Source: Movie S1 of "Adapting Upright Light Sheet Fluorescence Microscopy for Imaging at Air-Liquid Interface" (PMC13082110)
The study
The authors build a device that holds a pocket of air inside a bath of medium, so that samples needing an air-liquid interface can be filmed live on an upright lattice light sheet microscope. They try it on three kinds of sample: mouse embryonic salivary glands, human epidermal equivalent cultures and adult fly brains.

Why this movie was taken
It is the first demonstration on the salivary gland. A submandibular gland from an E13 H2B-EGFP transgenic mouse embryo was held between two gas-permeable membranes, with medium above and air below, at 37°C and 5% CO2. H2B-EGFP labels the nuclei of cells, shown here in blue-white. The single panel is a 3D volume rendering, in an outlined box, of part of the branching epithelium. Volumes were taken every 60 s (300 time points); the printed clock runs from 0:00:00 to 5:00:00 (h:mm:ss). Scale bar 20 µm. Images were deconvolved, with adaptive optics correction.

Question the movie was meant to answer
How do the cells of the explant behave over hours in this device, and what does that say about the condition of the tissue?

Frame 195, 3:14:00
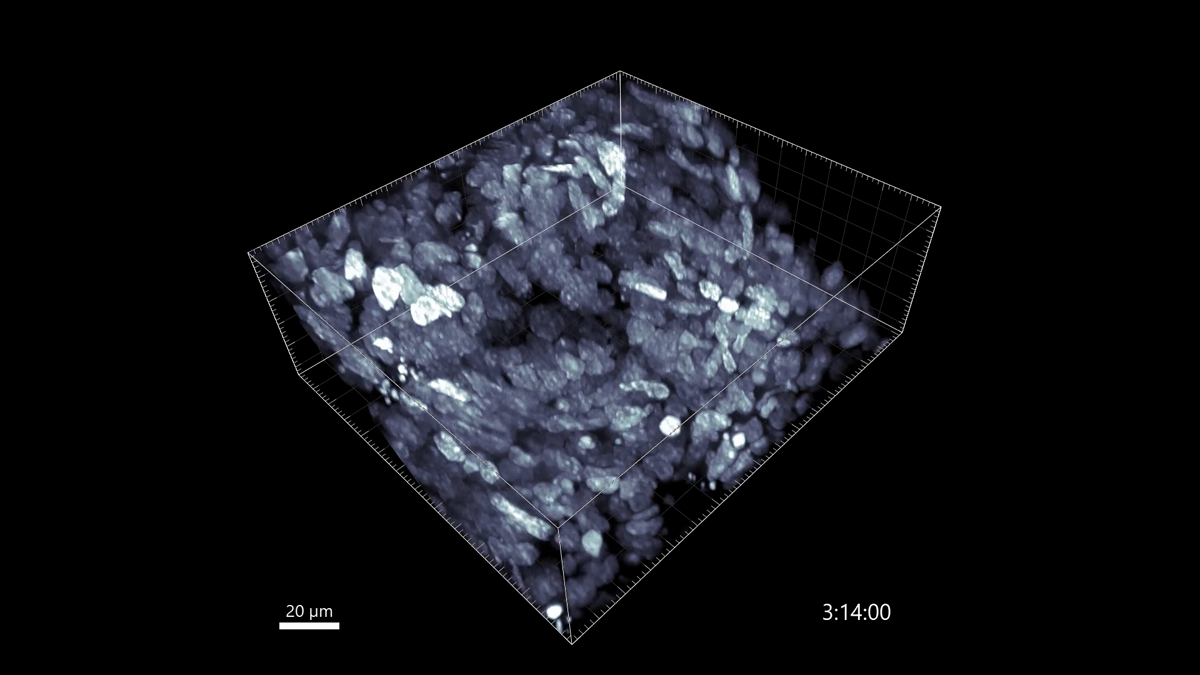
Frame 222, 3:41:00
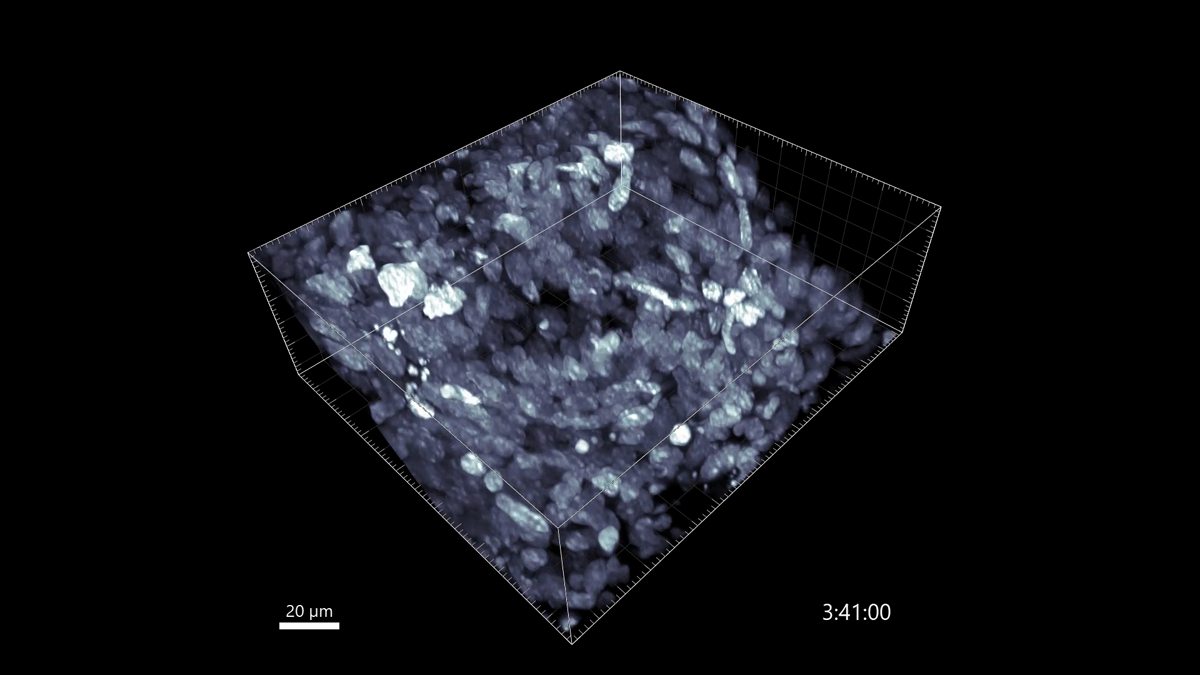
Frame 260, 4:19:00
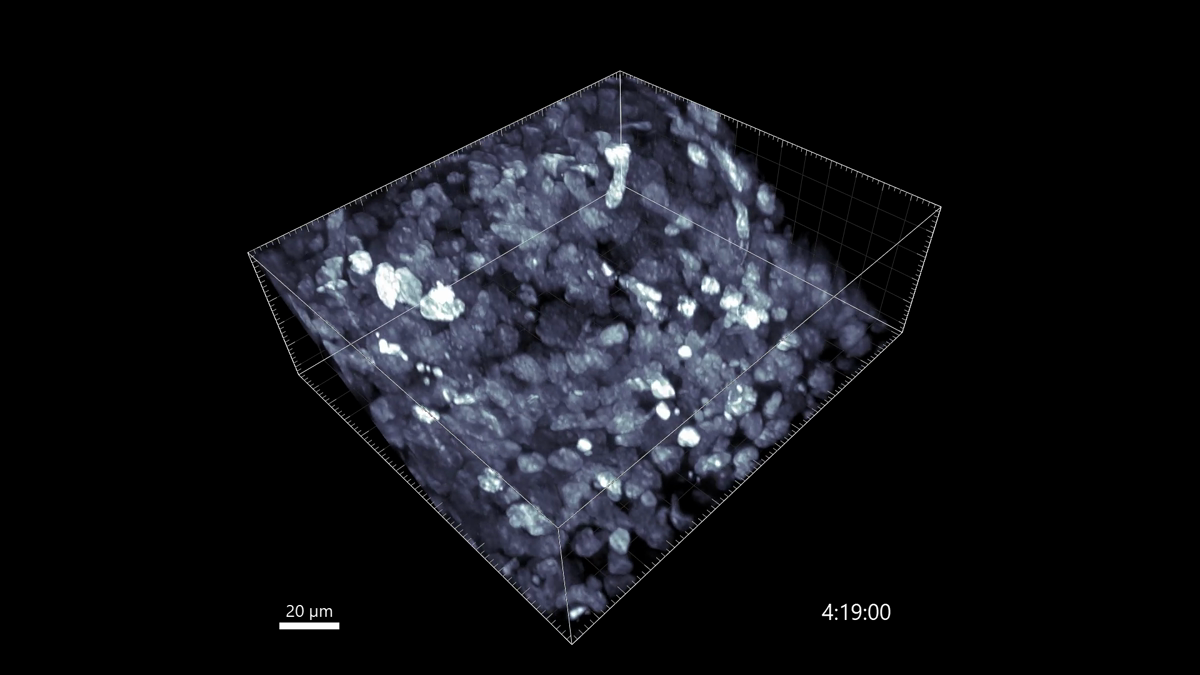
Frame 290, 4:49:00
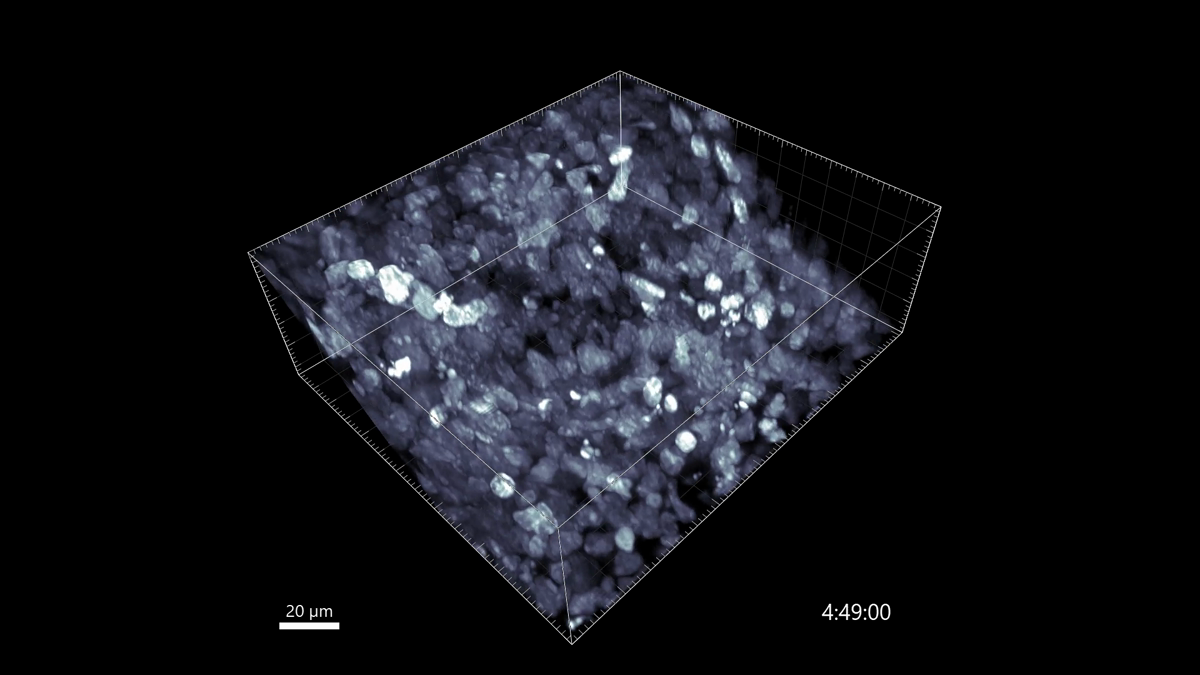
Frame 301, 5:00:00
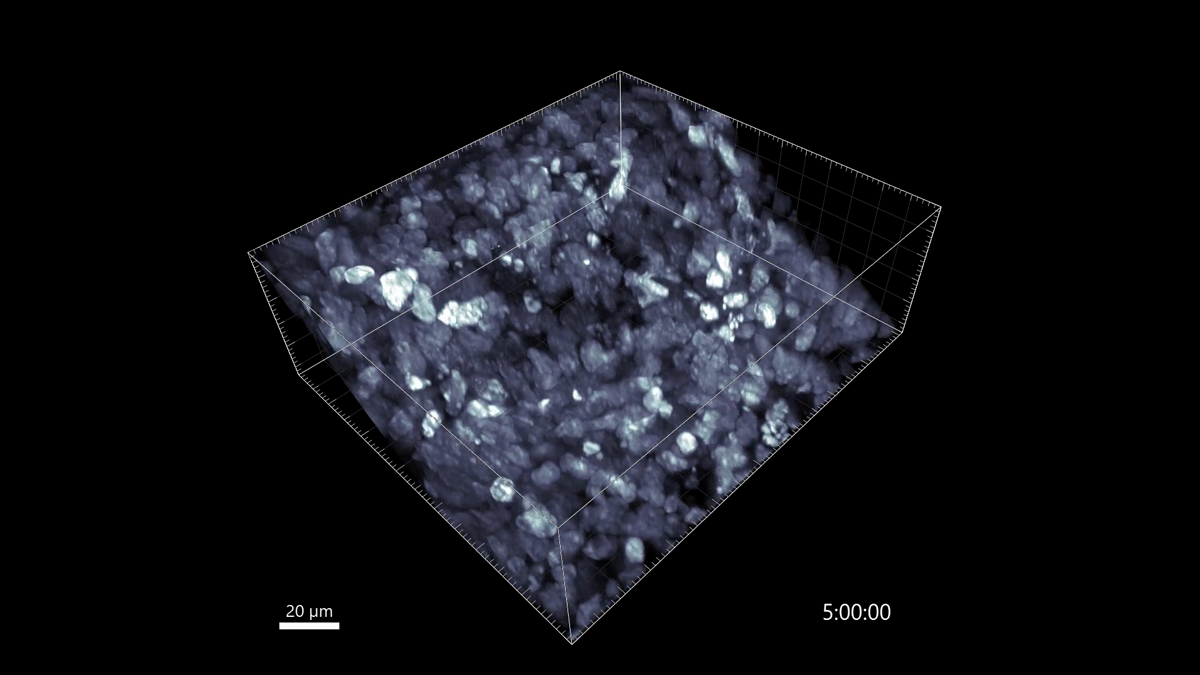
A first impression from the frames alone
Bright, shape-changing, very fast nuclei become common only in the second half, after the first clear deaths. One nucleus can be placed at each minute from 3:36 to 3:46, at about 11-15 µm/min in projection. Two are present together at 3:43-3:45, and more follow at 3:56-4:06 and 4:17, while neighbouring nuclei barely move. Such nuclei are much rarer before 3:30. Epithelial cells and fibroblasts do not normally travel this fast, so amoeboid leukocytes are the likely reading. The order (beaded nucleus at 2:39-2:44, fast cells from about 3:30) suggests recruitment to dying cells. An explanted gland has no blood supply, so any such cells would have to be resident or carried over. Identity and cause are inferred, and depth steps at 2:32-2:34 may have exposed a more populated layer.

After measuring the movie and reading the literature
Fast immune-like cells become common late
In one film of a mouse embryonic salivary gland, bright fast-crawling nuclei show up in 21 of 179 usable frames before about 3.5 hours and in 59 of 75 after; the authors already call such cells debris-clearing immune cells, and we found no sign that they head for dying cells.

What could not be tested comes first: the cells carry no identifying marker, there is one explant, and no unilluminated control. The proposed cause, recruitment to dying cells, was tested in projection and was not supported.

Most of this gland moves very little from minute to minute, with a median near 0.07 um/min. Against that background a few bright nuclei race through the bud, stretching and lobing. One can be followed by eye at frames 215-225; an automatic track over 210-228 averages 12 and peaks at 20 um/min in projection. Forty frames repeat the previous picture, none in that stretch.

The late rise is real in this movie. Large transient events occur in the bud in 21 of 179 usable frames before frame 210 (clock 3:29) and in 59 of 75 afterwards. Two well-separated events share a frame 0 of 179 times before and 23 of 75 after. Late events pasted into earlier epochs are recovered 90-95% of the time. The imaged content steps at frames 89, 153 and 155, but the rise comes 55 minutes after the last step, and landmark nuclei stay in place across it. 'Only' is too strong: fast tracks also occur at 78-85, 159-167 and 182-186, and a circular-shift test gives a modest p of 0.03 with a data-chosen split.

These are probably leukocytes, inferred from speed and shape. Fetal macrophages are in this gland by E13.5, although the speeds are closer to patrolling monocytes than to tissue macrophages in adult lung.

The 90 late events are no nearer to bright fragments than chance (14.0 um; null 14.5, range 12.6-16.8). A planted attraction of 30% of events would usually be found, one of 10% usually missed. Slightly more events than expected lie within 8 um, not significantly. One nucleus meets a bright body at 237-240, yet that body persists to 257. Fragment counts are low at the onset and rise afterwards.

The paper already says that immune cells migrate rapidly through the bud in this movie and remove debris. It gives no speeds or time course in the passages read and describes 3 hours of a 5-hour film. Figure 2B shows only a division; Figure S1 and Table S1 add nothing on these cells. Movie S2 cannot test repetition.

What is left as new is a measured late rise in leukocyte-like traffic in one explant, cause unknown. Raw volumes with a macrophage marker and a matched unilluminated explant would decide.

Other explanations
1. Imaged layer changed (about 12% as main cause). For: content steps at frames 89, 153, 155; correlation with 156-162 falls slowly to 0.75 by 300. Against: 9/46 frames with events in the 55 min after the last step, then 59/75; no step at 210; landmark nuclei persist across the onset.
2. One or two cells already present linger by chance (about 18%). For: one explant, many events per cell, fast tracks before 210, circular-shift p only 0.03. Against: simultaneous separate events 23/75 against 0/179.
3. Slow nuclei blinking into range, division or rendering artefact (<5%). Against: continuous paths on unique frames.
4. Recruitment to dying cells, as a cause within the main account (about 15%). For: fragments exist before the rise (strict count 14.2 at 170-189); one nucleus meets a bright body at frames 237-240. Against: proximity test null with a working positive control; the count had fallen to 6.4 at the onset and reaches 17.2 only afterwards; that body is still present at 257.
5. Illumination or culture stress, or spontaneous activation, as the cause: untestable here.

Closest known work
Nearest: PMC13082110 (source, opened): same cells, same movie, immune identity and debris removal stated. Left as new: the late rise (21/179 to 59/75 frames), projected speeds, and no detectable bias towards fragments.
PMC8766464 (opened by passages): CD11c-negative macrophages in mouse submandibular gland at E13.5, weak phagocytic activity; flow cytometry, not live.
PMC6374076 (opened by passages): time-lapse of macrophages migrating outside vessels in Csf1r-EGFP E11.5 kidney explants; another organ, no late influx in the passages read.
PMC4521583 (opened by passages): adult lung explants, patrolling monocytes 10 +/- 4.6 um/min in vessels, macrophages and interstitial cells 2-4; the speeds here match the former, which does not favour sessile macrophages.
PMC12558882 (opened by passages): review of gland macrophages, present at E13.5.
PMC7612538 (abstract only): live corpse clearance by fly embryo macrophages.

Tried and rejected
Proximity of events to fragments: loose detector too dense, about 65 per frame (6.1 against 6.9 um); strict detector null (14.0 against 14.7 um); repeated with a planted positive control, still null. First spike-in run returned nothing, redone. Removal of the core body after contact: not seen. Drift, repeats, saturation, mean brightness checked: brightness stays at about 52-55. Movie S2 detector: no usable result. Ten literature searches found no film of immune cells in embryonic salivary gland other than the source; only open papers were covered. Not possible here: 3D paths, markers, unilluminated control, second explant.

